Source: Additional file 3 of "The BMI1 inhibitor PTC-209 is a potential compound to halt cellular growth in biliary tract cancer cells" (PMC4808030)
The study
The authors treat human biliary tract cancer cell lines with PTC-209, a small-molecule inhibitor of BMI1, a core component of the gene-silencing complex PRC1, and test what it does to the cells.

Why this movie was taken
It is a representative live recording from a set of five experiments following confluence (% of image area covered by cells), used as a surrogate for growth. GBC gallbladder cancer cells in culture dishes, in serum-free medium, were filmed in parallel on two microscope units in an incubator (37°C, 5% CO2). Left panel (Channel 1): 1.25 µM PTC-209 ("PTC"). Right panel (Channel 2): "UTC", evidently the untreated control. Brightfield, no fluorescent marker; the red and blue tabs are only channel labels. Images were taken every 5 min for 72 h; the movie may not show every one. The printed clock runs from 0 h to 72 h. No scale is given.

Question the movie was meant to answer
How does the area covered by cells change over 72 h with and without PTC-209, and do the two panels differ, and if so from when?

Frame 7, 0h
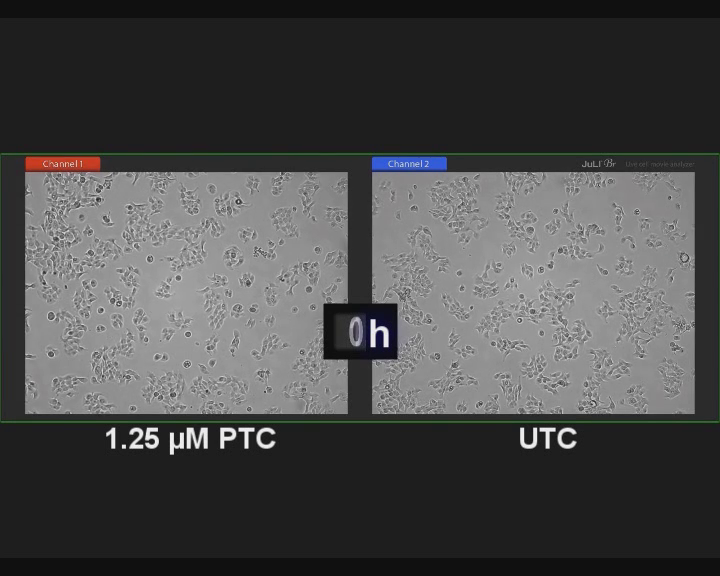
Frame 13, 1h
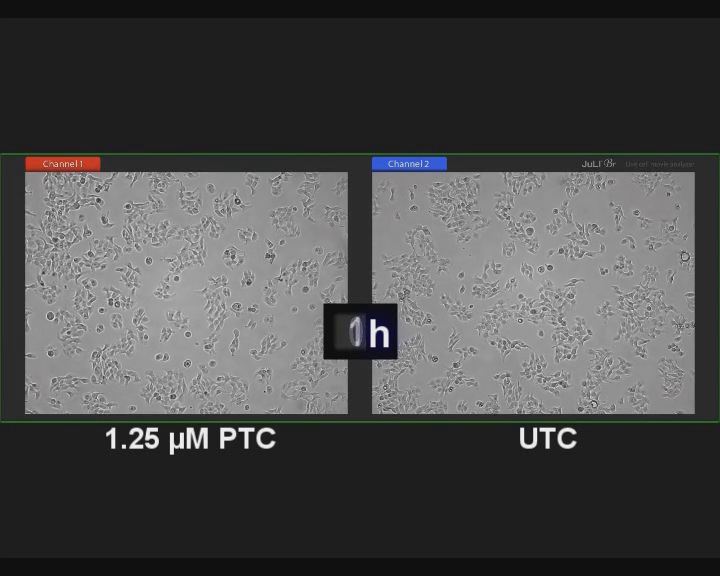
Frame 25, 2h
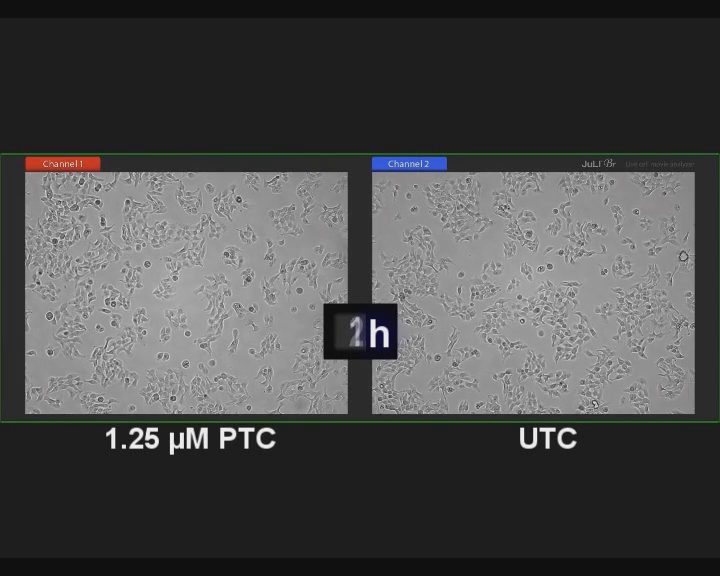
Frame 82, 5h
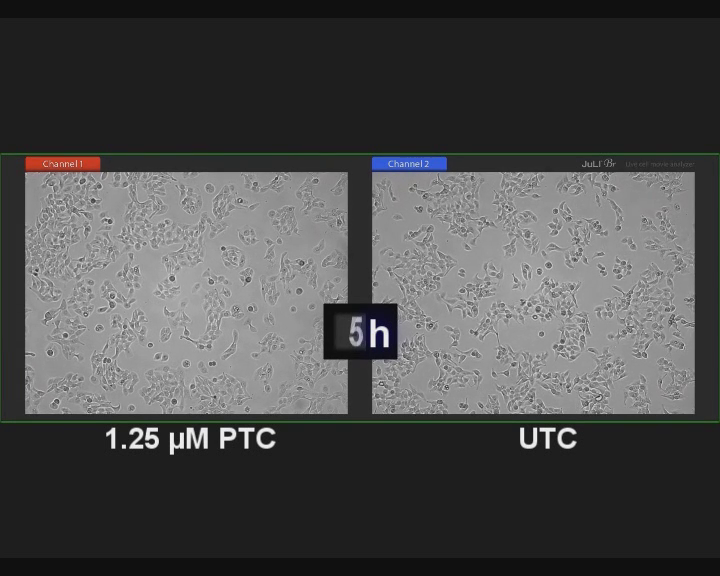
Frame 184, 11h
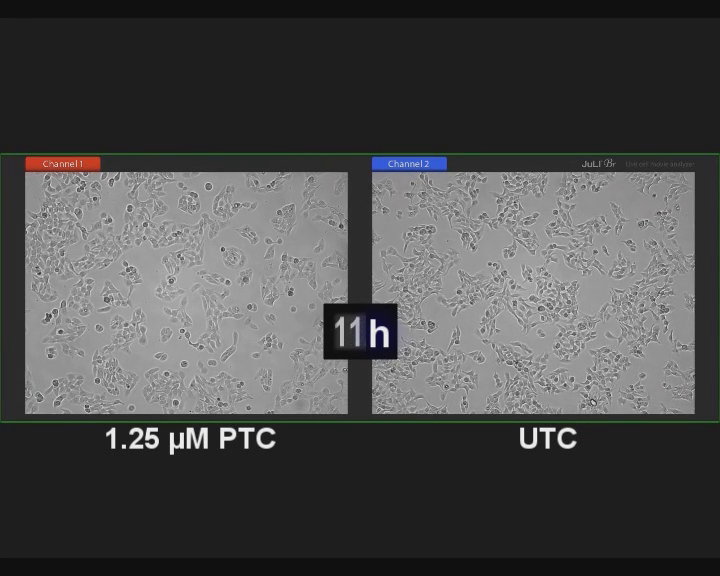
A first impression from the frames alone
Treated cells slow down hours before covered area differs. Frames and earlier notes: both dishes reshape at a similar pace at first. Treated cells then change less per step from about 1-2 h and move at roughly half the untreated pace by 4-5 h. Cover parts only at about 9 h. Established: an effect through loss of a chromatin regulator and altered transcription usually takes hours. Inference: PTC-209 may affect motility (cytoskeleton, adhesion or metabolism) early and partly apart from BMI1 loss. Lower motility could also contribute to the later cover deficit by limiting island dispersal. A dish, temperature or vehicle difference between the two microscope units is the main alternative.

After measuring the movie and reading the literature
Treated cells stop moving before growth visibly stops
In one recording with one dish per condition, gallbladder cancer cells given PTC-209 moved as briskly as untreated cells for about an hour, then slowed to about a third of the untreated pace by 4-5 hours, before the area they cover clearly fell behind; whether the drug or the dish caused this is untested.

Cause cannot be settled here: there is one dish per arm, one microscope unit each, no vehicle control, and no second movie. What follows is one recording.

Epithelial cancer cells in islands constantly exchange neighbours and push their edges in and out. I asked whether PTC-209 quiets this before it changes covered area.

It does in this field. At the start 81 of 150 tracked features in the treated dish moved at least 2 px in the next hour, against 67 of 138 untreated. At 4 h the counts were 14 of 168 and 68 of 163; at 6 h, 7 of 166 and 72 of 155. All 30 treated tiles slowed, 27 by more than half; no untreated tile did. The ratio was 1.06 at first, 0.66 by 1.4-2.1 h and 0.37 at 4-5 h, with a time constant near 2 h. An independent speed measure agrees, and hourly border turnover falls too. The first reader's 'half the pace' understates it.

Covered area separates at 7.5-9 h for moderate thresholds, but at 3-4 h for strict ones, because treated cells grow fainter. The order holds; the length of the lag depends on the threshold.

Blur and drift do not explain it. The fields were not matched: treated cells began more contracted, with more rounded blobs, so early parity might be recovery from handling. Against that, expansion-free motion was equal at first, and the ten treated tiles that changed least in cover and contrast started at the control level and slowed equally. A dish drifting in temperature or pH remains possible.

The paper uses the movie for confluence and calls the effect visible after 24 h. Its five-run mean shows a shared rise and separation at roughly 5-8 h, so cover timing here is typical. Motility is not described in what I read.

The likeliest reading is a fast drug effect on movement, a new case of known biology: PTC-209 inhibits wound closure measured at 2-24 h and lowers phospho-STAT3 within 30 minutes in other cancer lines. Two parts of the interpretation go unsupported. Independence from BMI1 was not tested: markers were read at 72 h, and PRC1 inhibition may act within an hour. Nor does slow movement necessarily cause the cover deficit: untreated cells later slow to the treated speed while cover keeps rising.

Deciding test: apply this measure to the five recordings, add vehicle, swap units, and compare with BMI1 depletion and early H2AK119ub and phospho-STAT3.

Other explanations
(a) Dish or microscope-unit difference (temperature, CO2, pH), about 20%. FOR: one unit per arm, no swap reported; treated islands start more compact with more rounded blobs, so early parity could be a larger recovery transient over a low baseline. AGAINST: non-expansive motion is equal at 0-0.8 h; early activity of treated tiles does not track their cover change or contrast loss (rho -0.11 and 0.01), and the 10 least-changing treated tiles fall just the same, 0.312 -> 0.120, vs untreated 0.302 -> 0.295. This weakens the transient idea but not a dish that cools or acidifies over hours.
(b) DMSO vehicle, under 3%: about 0.0125% by my calculation from the 10 mM stock; control was medium only.
(c) Optical or compression artefact, about 2%. Treated contrast falls (SD 16.8 -> about 14.1), but at equal added blur from 0 to 2 px untreated frames still correlate less (0.694 vs 0.897; at 1 px 0.887 vs 0.967). Blurring untreated frames alone by 1 px does reach the unblurred treated value, but leaves contrast (SD 7.9) far below that seen.
(d) Early dying cells becoming immobile, about 5%: most cells are spread and attached at 2-10 h; caspase rises only slowly; rounded blobs rise later, 19 at 6 h to 41 at 16 h (crude).
(e) Fewer mitoses alone: unlikely for a field-wide fall; division rates were not measured.

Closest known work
Nearest: PMC6815748 (opened by passages). PTC-209 at 0.01-0.1 uM inhibits wound closure in LNM35, A549 and MDA-MB-231 cells, measured at 2, 6 and 24 h, and 1-2.5 uM lowers phospho-STAT3 within 30 min. Same drug, direction and rough time scale. I could not see its figure, so whether 2 h or 6 h was significant is unknown. Left as new: gallbladder cells in serum-free medium, a continuous onset curve, and its order relative to covered area, in one recording.
PMC5697105 (opened by passages): 10 uM for 24-48 h reduces migration and invasion in head-neck cells; late, high dose.
PMC6757061 (opened by passages): 5 uM overnight, scratch scored at 24/48 h; migration reduced, movement and focal-adhesion genes down.
PMC9739103 (opened by passages): migration and invasion assessed, phospho-AKT lowered; treatment effect checked at 48 h.
PMC7822878 (abstract only): PTC596 inhibits microtubule polymerization; not evidence about PTC-209.
PMC7188281 (opened by passages): PTC-318 lethality; PTC-209 not tested in the passages read.

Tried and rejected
Raw frame differences: confounded by contrast, replaced by correlation. First crop included label and dark border: discarded. Blur explanation rejected by equal blurring. Stage drift (at most 0.25 px/step) registered out. Spreading transient: weakened by subtracting expansion and by the tile test, not excluded. Integer-step tracking exaggerated the effect by locking small steps to zero; replaced by sub-pixel tracking. Dark-blob counts are crude and not used as division rates. 'Lag of several hours' is kept only for moderate cover thresholds.

